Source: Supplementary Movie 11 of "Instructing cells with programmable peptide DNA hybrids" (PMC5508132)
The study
The authors attach short peptides to a non-adhesive alginate-coated glass surface through DNA tethers. Adding soluble DNA strands displays a peptide (ON) or strips it off (OFF), so they can test how cells respond to signals that change over time.

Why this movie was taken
It tests two signals controlled separately under one neurosphere, a cluster of neural stem cells from newborn CD1 mouse spinal cord. The surface first carries a peptide mimicking the growth factor FGF-2; IKVAV, a peptide from laminin-1, is later added and then removed. Labels at top left give the signal state. Single panel, live phase contrast, 40x lens, no fluorescent markers. The printed clock (hours:minutes) runs from 05:50 to 37:22. The caption gives one image per minute and a total of 32 h 14 min; the file has about 474 distinct frames, so they are about 4 min apart by the clock. Scale bar 10 µm.

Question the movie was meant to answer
Do the shape of the neurosphere and the position of its cells change when the second signal is added or removed, and if so, how and when?

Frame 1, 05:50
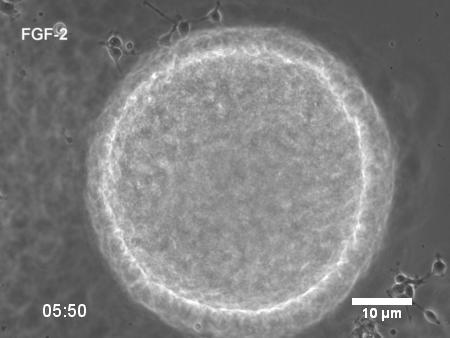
A neurosphere is a ball of neural stem and progenitor cells held together by cell–cell adhesion, probably largely through cadherins. How far it stays rounded or spreads depends on the balance between that cohesion, with the cells' actomyosin tension, and their grip on the surface below. Here the alginate gives almost no grip, so tethered peptides provide the designed cues. The FGF-2 mimic should act through FGF receptors, which in other neural stem cell work favour proliferation and the undifferentiated state. IKVAV comes from laminin and is known to support adhesion, migration and process outgrowth, partly through integrins. Adding and then stripping IKVAV tests whether cells leave the cluster when they gain a foothold, and whether they return when they lose it.

With only the FGF-2 mimic displayed, cohesion is winning. The sphere is nearly circular, with a smooth, continuous margin; rounded cells are packed into its rim, and no cell is clearly crawling out or sending a long process onto the surface. The core is too thick to resolve single cells by phase contrast. A few small cells outside already carry thin processes, so the surface is not completely without attachment; whether they came from this sphere cannot be told.

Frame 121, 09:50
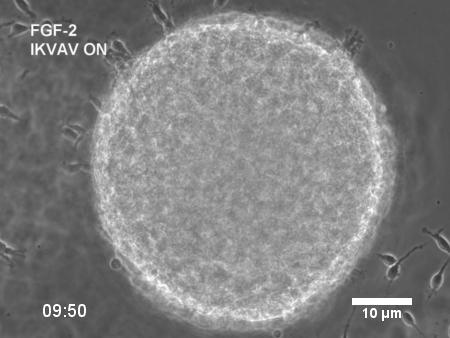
The sphere stays cohesive as a whole, but single rim cells begin to leave it before IKVAV is switched on; the label first reads ON at 09:22. On the right flank a process pushes out of the rim from 08:30, the cell body squeezes out behind it by 08:54, and the cell rounds up free of the margin by 08:58. On the left flank fine processes leave the rim from about 09:02 and small cell bodies sit there by 09:26. So rim cells can exit with only the FGF-2 mimic labelled, and neighbouring single cells, which extend and retract processes throughout, show that some grip exists without IKVAV.

Early exit is also reversible. With IKVAV already labelled ON, the right-flank cell slides back against the rim between 09:34 and 09:46 and can no longer be picked out by 09:50; whether it went in or under cannot be told. IKVAV may strengthen the hold of such explorers, probably partly through integrins, but it did not start them. Some cells at the upper-left margin are neighbours that reach in from outside.

The outline stays nearly circular and no wider. The pale rim on the right narrows by about a third, mostly before 09:00, so IKVAV cannot be the cause; rim cells may be compacting or settling, though a focus change could look the same.

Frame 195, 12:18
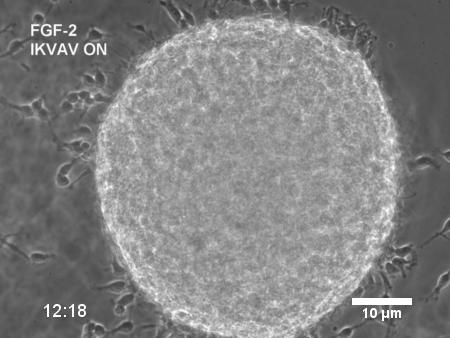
The sphere is now shedding cells from its edge onto the IKVAV-bearing surface, while its core stays cohesive. Short processes appear at the margin first, and cell bodies then show up beyond it. On the right flank this is seen cell by cell: a process reaches out of the rim from 09:58, and by 10:18 the whole cell has come out along it. On the lower-right flank, a few thin extensions by 10:38 become a fringe by 11:54 and a small cluster of cells by 12:18, though a neighbour that had anchored a process on the margin joins this group too. Similar groups build up around much of the perimeter, fastest after about 11:00. So many new cells in two and a half hours are unlikely to come from division alone.

IKVAV probably lets leading processes grip, perhaps partly through integrins, so that traction can overcome cadherin cohesion in rim cells first. What differs from the brief exit before IKVAV is the number of cells leaving and how many stay out. The pale rim has nearly gone around much of the edge and the sphere looks slightly elongated, consistent with settling onto the surface, though focus may contribute. Without an IKVAV-free control, outgrowth already under way could explain part of this.

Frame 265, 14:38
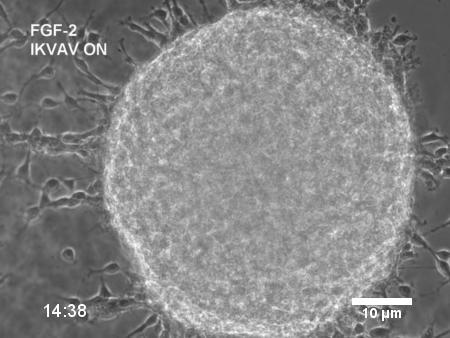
The sphere is moving from local shedding to radial outgrowth: cells now extend well beyond the rim, many still linked to it by processes or neighbouring cells. On the left flank, the loose clusters of 12:18 rearrange through about 13:50, and by 14:14 two strands of cells run outward from the margin, becoming longer and more crowded by 14:38. Upper-left rim cells also stretch radially. Chain-like migration is familiar in other neural precursors, and here IKVAV probably gives leading cells traction while cell–cell adhesion keeps followers attached.

Outgrowth remains uneven. On the right flank, fine processes at the margin precede a small group of cells, but a neighbour already there reaches toward the sphere, so arrivals may contribute. One isolated cell at lower left stays rounded from about 13:50, so not every cell is spread.

The core stays round and barely wider, so cohesion still holds there. Its slight rightward shift could be traction or stage drift.

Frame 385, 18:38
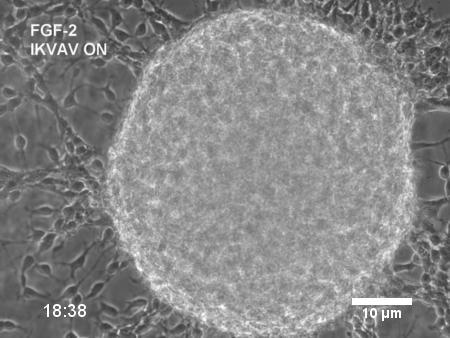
Outgrowth is maturing into a connected cell network around a core that still does not spread. On the left flank, neighbouring strands become bundled by 15:58; by 17:18 a long oblique cord joins them at the margin, and cells then crowd around this junction. Cord fusion probably reflects cells gripping both IKVAV and one another. Between cords, many cells are separate and bipolar or multipolar, so migration is not only chain-like. The upper-right flank instead fills with closely packed cells, mostly after 15:58. Continued exit probably dominates, with division and arrivals possibly adding cells.

The sphere's margin now runs straighter between attachment sites, clearest on the upper-left flank from 17:18, and comes to a blunt corner where the left cords insert. That suggests the cords are under tension and pull on a cohesive core, though local cell loss could also flatten the edge. A cell that rounds up sharply at 16:38 might be dividing, but no daughter pair can be followed.

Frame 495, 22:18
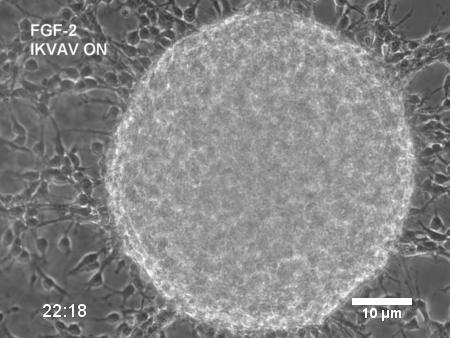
The outgrowth is now being remodelled rather than built up steadily: IKVAV lets cells grip while still allowing them to let go and move on. The oblique left cord is still clear at 19:14 but breaks up over the next hour or so, and a looser mesh replaces it by 22:18, so "maturing" in my last note overstated its stability. On the lower-right flank, the packed cells disperse by 19:50, leaving open surface. Fine processes then reach across from the margin, and parallel strands with cell bodies form there by 21:42. This probably reflects outward migration followed by a new wave from the rim, though cells could also be entering from outside. Rounded cells meanwhile crowd the upper-left flank, while the dense upper-right patch opens into strands.

The core keeps nearly the same width. Its lower-right edge straightens beside the new strands, with a corner where they insert, supporting local pulling on a cohesive core. Local cell loss remains possible.

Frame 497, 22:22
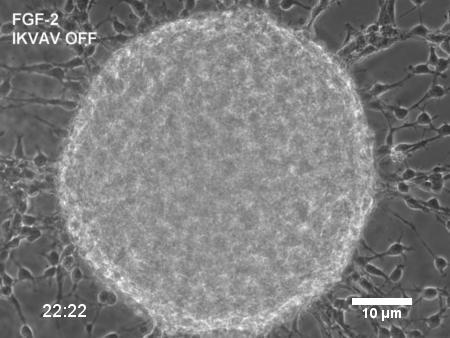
The sphere has not visibly collapsed or drawn its outgrowth back at the first view labelled IKVAV OFF. The core stays round and about as wide as before, and many surrounding cells still have long bipolar or branched processes, with strands reaching the margin on the upper-left and upper-right flanks. Grip therefore outlasts the label change, at least briefly, whether because peptide stripping is incomplete or because cells hold on to one another, their own matrix or residual attachment sites.

The neighbouring cells are arranged very differently, and few can be matched confidently even after allowing for the whole sphere's sideways shift. Crawling could hardly reorganise so many cells in the four minutes on the clock. A pause in recording or disturbance during strand addition is more likely, with some cells perhaps dislodged. The sparser right flank therefore cannot be credited to IKVAV loss; this view is best treated as a new baseline for judging retraction.

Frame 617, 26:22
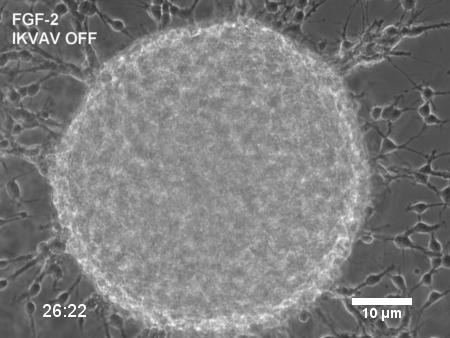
Four hours after IKVAV was switched off, the outgrowth is reorganising without clearly withdrawing as a whole. The core stays round and almost the same width, though it has begun to slide slowly toward its left flank, and spread cells still surround it. On the right flank, compact cell pairs at 23:02 give way by 23:42 to cells joined by long processes, so cells still find enough grip to extend. By 25:42 some have clustered again, suggesting that contacts keep being made and broken.

Cell–cell adhesion may now be organising more of the outgrowth. The upper-right cord persists and becomes a compact bundle by 25:42, while the crowded lower-left cells gather into radial bundles from about 24:22. On the left flank, strands converge on a drawn-out point of the margin by 26:22, suggesting that they still carry tension. Residual IKVAV, cell-made matrix or neighbouring cells could anchor them.

One cell can be followed back to the sphere: a bipolar cell beside the upper-right margin at 25:42 slides along the rim, overlaps it at 26:14–26:18 and has merged with it by 26:22. Phase contrast cannot say whether it went into the sphere or under its edge, and one return does not show that losing IKVAV caused it, since a rim cell also came back while IKVAV was labelled ON.

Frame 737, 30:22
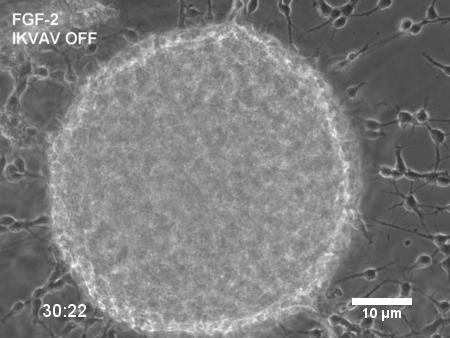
The outgrowth is loosening from the sphere in places and partly being drawn back into it, the clearest change since IKVAV was switched off, though not a uniform withdrawal. The upper-right cord is thick at 27:02; its crowded inner part shrinks to a wedge at the margin by 27:42, and a pair of rounded cells that had separated from it moves into the wedge at 27:46–27:50. The wedge sinks into the rim by about 28:10. The outer part is left behind as a thin file of elongated cells, held to the margin by little more than a process. So some cells rejoin the sphere's edge while others stay out, and one emerges beside the wedge from about 28:02, so traffic runs both ways. Weakening grip with cell–cell pull toward the core probably explains the split, yet cords also broke up with IKVAV on.

On the left flank, the drawn-out point recedes by 28:22, as expected if its pulling strands released. The top margin becomes peaked where a strand inserts, so tension persists there. Beyond the upper-left flank, hazy material lying out of focus appears by about 28:02; it may be another aggregate or cells lifting off.

Right-flank cells keep long processes but gather into short chains and small clusters, with fewer links to the margin, perhaps favouring cell–cell adhesion. The core is at most slightly narrower and keeps sliding slowly left; its blurred right rim could mean that edge is lifting, or a focus change.

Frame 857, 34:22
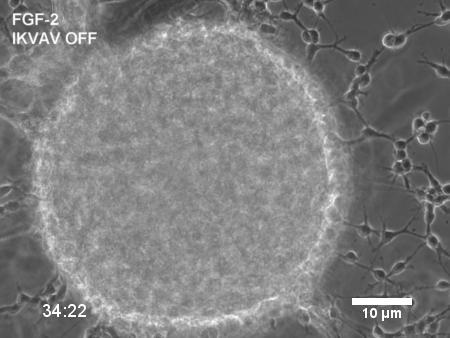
The outgrowth is now condensing around cell–cell contacts more than returning to the sphere. On the right flank, a chain forms by 32:22, rounded cells pack into small clusters by 33:02, and by 34:22 clusters and chains are joined by thin, straight processes, one arching back to the margin. This strengthens the adhesion interpretation: with IKVAV stripped, neighbours probably offer better grip than the surface, although FGF-2-mimic signalling and time alone could contribute. On this flank no cell can be followed into the sphere in these hours.

On the left flank, loose strands draw together into a cord by 33:02, and the margin is pulled into a corner where it inserts, so some anchorage still bears tension. The sphere shifts a further 3% of its diameter toward this side, about 8% in all since IKVAV went off, while a spread cell on the far right stays almost in place, arguing against stage drift. The shift began hours before the cord formed, so other left-side strands or release on the right must also contribute.

The hazy, out-of-focus material beyond the upper-left flank spreads toward the sphere and reaches its rim by about 33:00–33:30, which blurs that edge. It may be a neighbouring aggregate or a lifted mass of cells coming into contact, and it could add to the pull. The core keeps its width.

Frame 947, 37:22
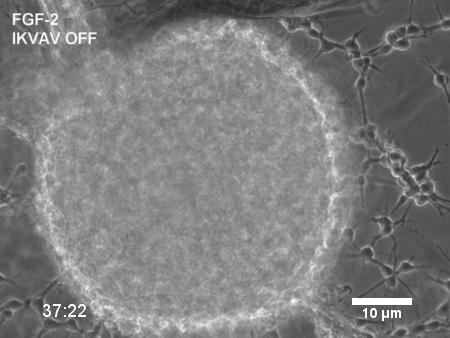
Cells on the right flank are completing their shift from a loose network to compact aggregates, and the aggregates are merging with one another. The short chain packs against the outer cluster by 35:22. A separate small rounded cluster then links to them by processes at 35:50 and joins them by 36:22, making a thick oblique cord by 36:54. Cells probably pull along shared processes and then tighten cadherin contacts, as expected when neighbours hold better than the IKVAV-stripped surface.

The cord's inner end now reaches the margin through a few cells, and a rounded cell sits against the rim lower down. This brings some cells back into contact with the sphere, but none visibly enters it in these hours. Cells below the cord regroup into a star with long processes, so some grip remains.

The core keeps its width. Its leftward shift has stopped and eased back slightly, as if the pull from that side had weakened. The hazy material on the upper-left flank now overlaps the rim, so the sphere's edge there can no longer be traced; contact or fusion with another aggregate would look like this, but so would cells lifting out of focus. By the end, IKVAV removal has been followed by clustering rather than full return, though time and FGF-2-mimic signalling remain possible contributors.

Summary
The neurosphere's form reflects a contest between cell–cell cohesion, probably cadherin-based with actomyosin tension, and grip on the surface. With only the FGF-2 mimic (05:50 to 09:18), cohesion prevailed: the sphere stayed round, though nearby single cells extended processes and one rim cell came out by 08:54. After IKVAV was switched on (label first seen 09:22), cells gathered at the margin, mostly after 11:00, and by 14:38 extended radially as strands and single cells. IKVAV probably gave them traction, perhaps partly through integrins. The outgrowth stopped expanding by about 18:00 and kept remodelling to 22:18, with cords forming, breaking and re-forming, while straightened and cornered margins suggested pulling on a cohesive core.

After IKVAV was switched off (label first seen 22:22), spread cells persisted for hours. A thick cord was partly drawn into the rim between 27:02 and 28:10, and from about 32:22 right-flank cells gathered into chains and clusters, which merged into a thick cord by 36:54. The core kept nearly the same width throughout.

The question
The movie answers the addition half fairly clearly and the removal half partly. After addition, cells moved outward from the rim while the core stayed almost round and hardly widened (05:50, 12:18, 14:38, 22:18). Rim cells had begun to exit before the label (08:30–09:18), and some cells may have arrived from outside, so IKVAV need not explain it all. After removal, the change was slow: one cell merged with the rim at 26:14–26:22, a cord's inner cells followed by 28:10, and most others clustered outside from about 32:22 to 37:22. Return was therefore partial, and whether cells went into the sphere or under its edge is not resolved. The cell arrangement jumps between 22:18 and 22:22, so losses there cannot be assigned to peptide removal. One sphere without an always-ON or FGF-2-only control cannot separate signal from time. Other spheres of the same study help: in Supplementary Movie 10 most outgrowth withdrew within about 7 h of the start of the first OFF recording and returned after ON, but a second OFF left many cells scattered outside; in Supplementary Movie 7, with IKVAV kept on from 30 to 48 h, a dense sheet of cells persisted.

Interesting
1. After removal only a few cells rejoin the sphere, while most regroup beside it (26:22, 28:10, 37:22). Loss of surface grip may favour the nearest neighbour, making return depend on surviving links. Clustering is clear; its cause is uncertain, and one rim cell also came back at 09:34–09:50 with IKVAV on. Track sparsely labelled cells after stripping IKVAV or a scrambled peptide, with and without N-cadherin blockade.

2. The pale rim narrows before IKVAV, is nearly gone during outgrowth, and a hazy rim reappears on the right after removal (05:50, 14:38, 37:22). The sphere's base may settle and later partly lift. Confidence is low, because focus could mimic this, and the blur on the upper-left comes at least partly from separate hazy material that approaches from 28:02. Confocal side views or interference reflection imaging would measure contact area.

3. After removal the sphere shifts leftward by about 8% of its diameter up to 34:22, while a far-right cell stays almost in place over the last four of those hours, and margins are drawn into corners where strands insert. Uneven pulling may move the whole aggregate, with the hazy mass on that side perhaps adding to it later. Tension is fairly likely; the cause of the shift is uncertain. Cut individual strands by laser and measure recoil and sphere movement, using surface fiducials to exclude drift.

